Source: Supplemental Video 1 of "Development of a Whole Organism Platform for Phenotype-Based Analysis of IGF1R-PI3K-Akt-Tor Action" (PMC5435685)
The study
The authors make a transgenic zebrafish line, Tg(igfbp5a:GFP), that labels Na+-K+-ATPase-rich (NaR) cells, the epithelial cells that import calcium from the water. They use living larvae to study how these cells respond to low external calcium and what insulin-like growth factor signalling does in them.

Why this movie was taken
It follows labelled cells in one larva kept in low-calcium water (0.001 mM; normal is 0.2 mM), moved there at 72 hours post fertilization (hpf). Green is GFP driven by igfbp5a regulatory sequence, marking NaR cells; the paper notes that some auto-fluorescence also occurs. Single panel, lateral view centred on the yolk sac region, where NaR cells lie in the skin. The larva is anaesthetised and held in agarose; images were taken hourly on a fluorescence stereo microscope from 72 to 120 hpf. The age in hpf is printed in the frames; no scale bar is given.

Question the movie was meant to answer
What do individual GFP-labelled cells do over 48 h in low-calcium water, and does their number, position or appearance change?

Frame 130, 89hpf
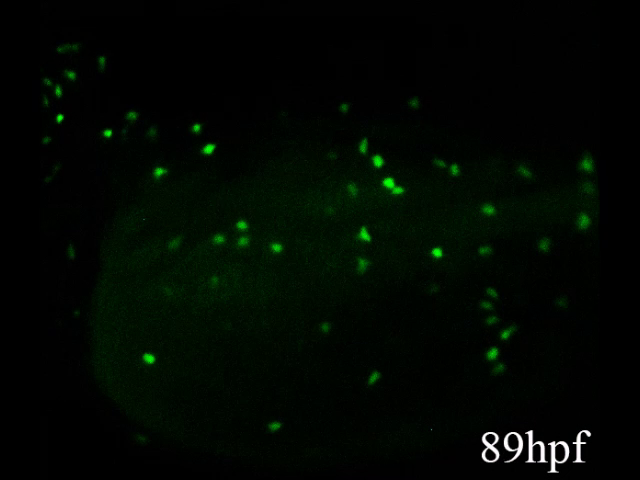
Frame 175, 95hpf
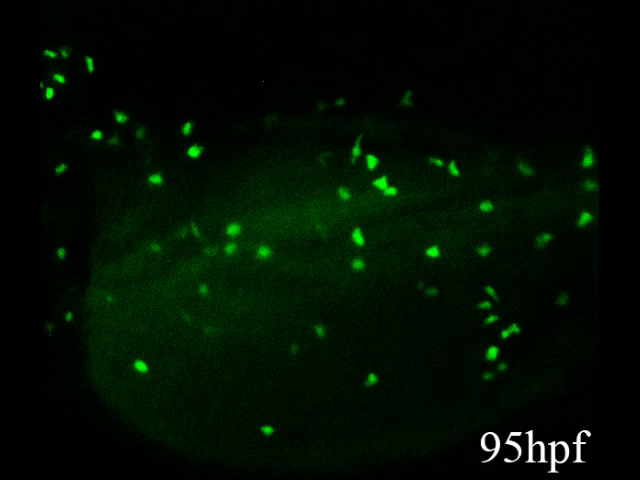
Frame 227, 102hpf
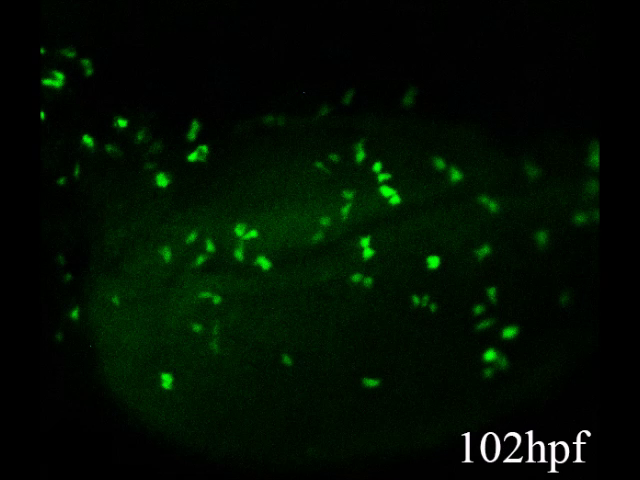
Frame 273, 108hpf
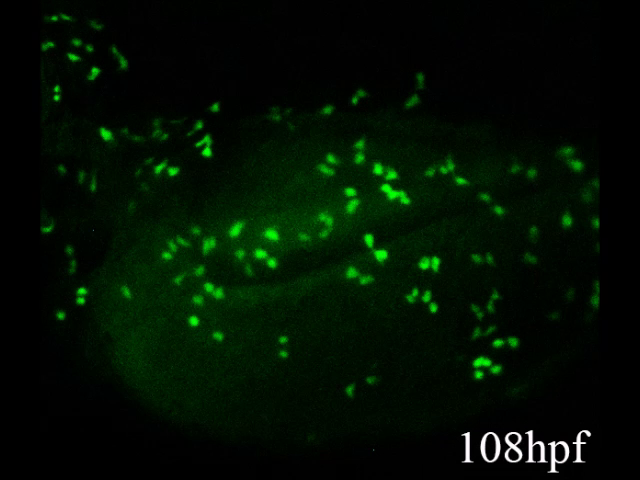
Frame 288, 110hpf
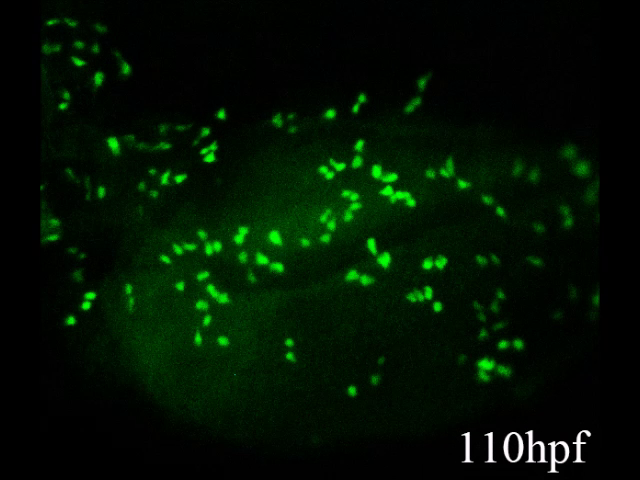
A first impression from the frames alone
Dim NaR cells tend to divide first and the brightest tend to divide late or not at all. Seen: many of the earliest divisions (90-98 hpf) are in weakly labelled cells. These include the dim cell headward of the cluster, the faint cell first seen near 80 hpf, another faint mid-yolk cell, and the dim member of the pair ventral to the row. That dim member splits at 96 hpf, while its bright neighbour about a cell width away waits until 101. The brightest cell of the cluster and the bright caudal yolk cell wait until about 105, and the bright headward ventral cell becomes two-lobed and is then lost. At least one weak ventral cell divides late (105-106), so this is a tendency. Known: Igfbp5a binds IGFs and its proteolysis releases them. Inference: reporter level at transfer may mark maturity or the depth of quiescence, or high Igfbp5a may hold local IGF down for longer. Alternatively, dim cells may be recent arrivals that never became quiescent. The background predicts that cells re-enter the cycle but not which go first.

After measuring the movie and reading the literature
First dividing cells are dim; brightness predicts poorly
In one zebrafish larva moved to low-calcium water, all 8 skin cells clearly seen to divide first glowed less than typical, but 6 of the 18 clearly later ones were just as dim and included the very last, so a cell's brightness does not reliably predict when it divides.

When calcium falls, calcium-importing skin cells (NaR cells) leave rest and divide. The first reader proposed that weakly GFP-labelled cells go first and the brightest last or never. As a general rule this fails here: brightness at 75-88 hpf does not rank cells by first division (rho 0.21, p=0.30, 26 clear cells). A median split, the sharpest frames and an automatic scorer that caught only 15 of 26 divisions also show no trend.

A narrower statement survives. All 8 of 8 cells clearly split by 96 hpf were dimmer than the frame median, against 6 of 18 later ones (p=0.005). Correcting for the choice of cut-off gives p=0.021, and permuting within head and tail halves p=0.002. The named neighbours fit: the dimmer splits at 96, the brighter at 101/102, hours that cannot be separated because their pictures are identical.

But dim cells also come last. Of 13 cells below 0.9, seven split by 96 and six at 105-108. The six brightest clear cells split at 101-105. The brightest of the cluster splits before its dimmer neighbours. One bright, one middling and one dim ventral cell were lost, so loss is not a mark of brightness.

The narrow statement is fragile. The two brightest cells have uncertain timing. If they and four other ambiguous cells are timed at their earliest hint of splitting, 9 of 14 early and 8 of 23 late cells are dim and nothing is significant (p=0.23). Dropping four weak early cells gives p=0.14. Scoring was only partly blind. Division is later towards the tail (rho 0.48), and at least one dim caudal cell varies with focus. Saturation could delay bright splits, though shifting bright cells 1-4 h earlier leaves the early-dim contrast. There is one larva and no other movie.

Cause is untested. A graded brake by Igfbp5a predicts a monotonic relation, which is not seen. Recent arrivals may explain some early dim cells, but others split at 100 and 106. That dim cells are a mixture of states is inference.

The source paper plots cell numbers and whole-larva GFP and nothing was found relating one cell's brightness to its timing. Fig 5a highlights the same pair and a lost cell. Later work counts how often NaR cells divide, and uneven exit from quiescence is established in culture. This is at most a weak new instance of that, needing a confocal cohort with a cell-cycle marker.

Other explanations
1) Chance plus scoring choices in one larva, 0.4. For: sensitivity to ambiguous cells. Against: corrected p=0.021, robust to 2 h jitter.

2) Position and tilt, 0.4 as a contributor. For: division is later towards the tail (rho 0.48, p=0.014); GFP-time rho is 0.47 (p=0.056, n=17) in the head half but -0.09 (n=9) in the tail half; dim caudal cell (510,362) changes with focus, faint at 82 and clear at 86-87 hpf. Against: stratified permutation p=0.002.

3) Saturation delays seeing a bright split, 0.15 as main cause. For: a simulated clipped pair needs 1.5-2 px more separation. Shifting bright cells 1, 2 or 4 h earlier lowers rho to 0.14, 0.11, 0.08. Against: the early-dim contrast stays at p=0.005-0.020 under those shifts.

4) Recent arrivals that never became quiescent, 0.25 for a subset. For: (360,180) brightens from almost nothing and splits at 96; arrival (436,286) is a pair by about 95. Against: arrivals (213,285) and (300,347) split at 100 and 106.

5) High Igfbp5a restrains local IGF, or GFP marks quiescence depth, 0.1. For: first dividers dim. Against: no graded relation, and the latest cells are also dim. Untested here.

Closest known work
Nearest opened: PMC5435685 (source), same larva and divisions, but no link of one cell's brightness to its timing; that link is all that is left as new.
PMC6764821 (Trpv6, eLife 2019, opened by keyword): same reporter, division scored by a published system; nothing found on GFP level or timing.
PMC8063699 (Stc1a 2021, opened by keyword): cells scored as divided 0, 1 or 2 times, so uneven division is known; not ranked by GFP.
PMC7185994 (Papp-aa, eLife 2020, opened by keyword): Papp-aa needed for reactivation; nothing found on which cells go first.
PMC5567331 (Nat Commun 2017, opened by keyword): cultured fibroblasts leave quiescence unevenly according to prior growth and size, larger cells more readily. Same kind of question, other cells and predictor.
PMC12704899 (sea anemone, abstract only): longer starvation delays re-entry; other organism.
Liu et al. 2018 on the scoring system did not come up in searches and was not read.

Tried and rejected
First tracker jumped at 89-90 and 102-103; replaced. The 72-74 hpf values in a check were measured off the cells; their p=0.017 was discarded. Re-registered, rho is 0.24, p=0.25. Automatic scoring missed 11 of 26 divisions, including clear ones such as (372,230), and agreed with mine only at rho 0.59, so its null is weak evidence. A check returned nothing and was rerun. A median split gave p=0.53. The head-half trend (rho 0.47, p=0.056) was post hoc and is not claimed. Worst-case timing removed the early-dim result and lowered the probabilities.

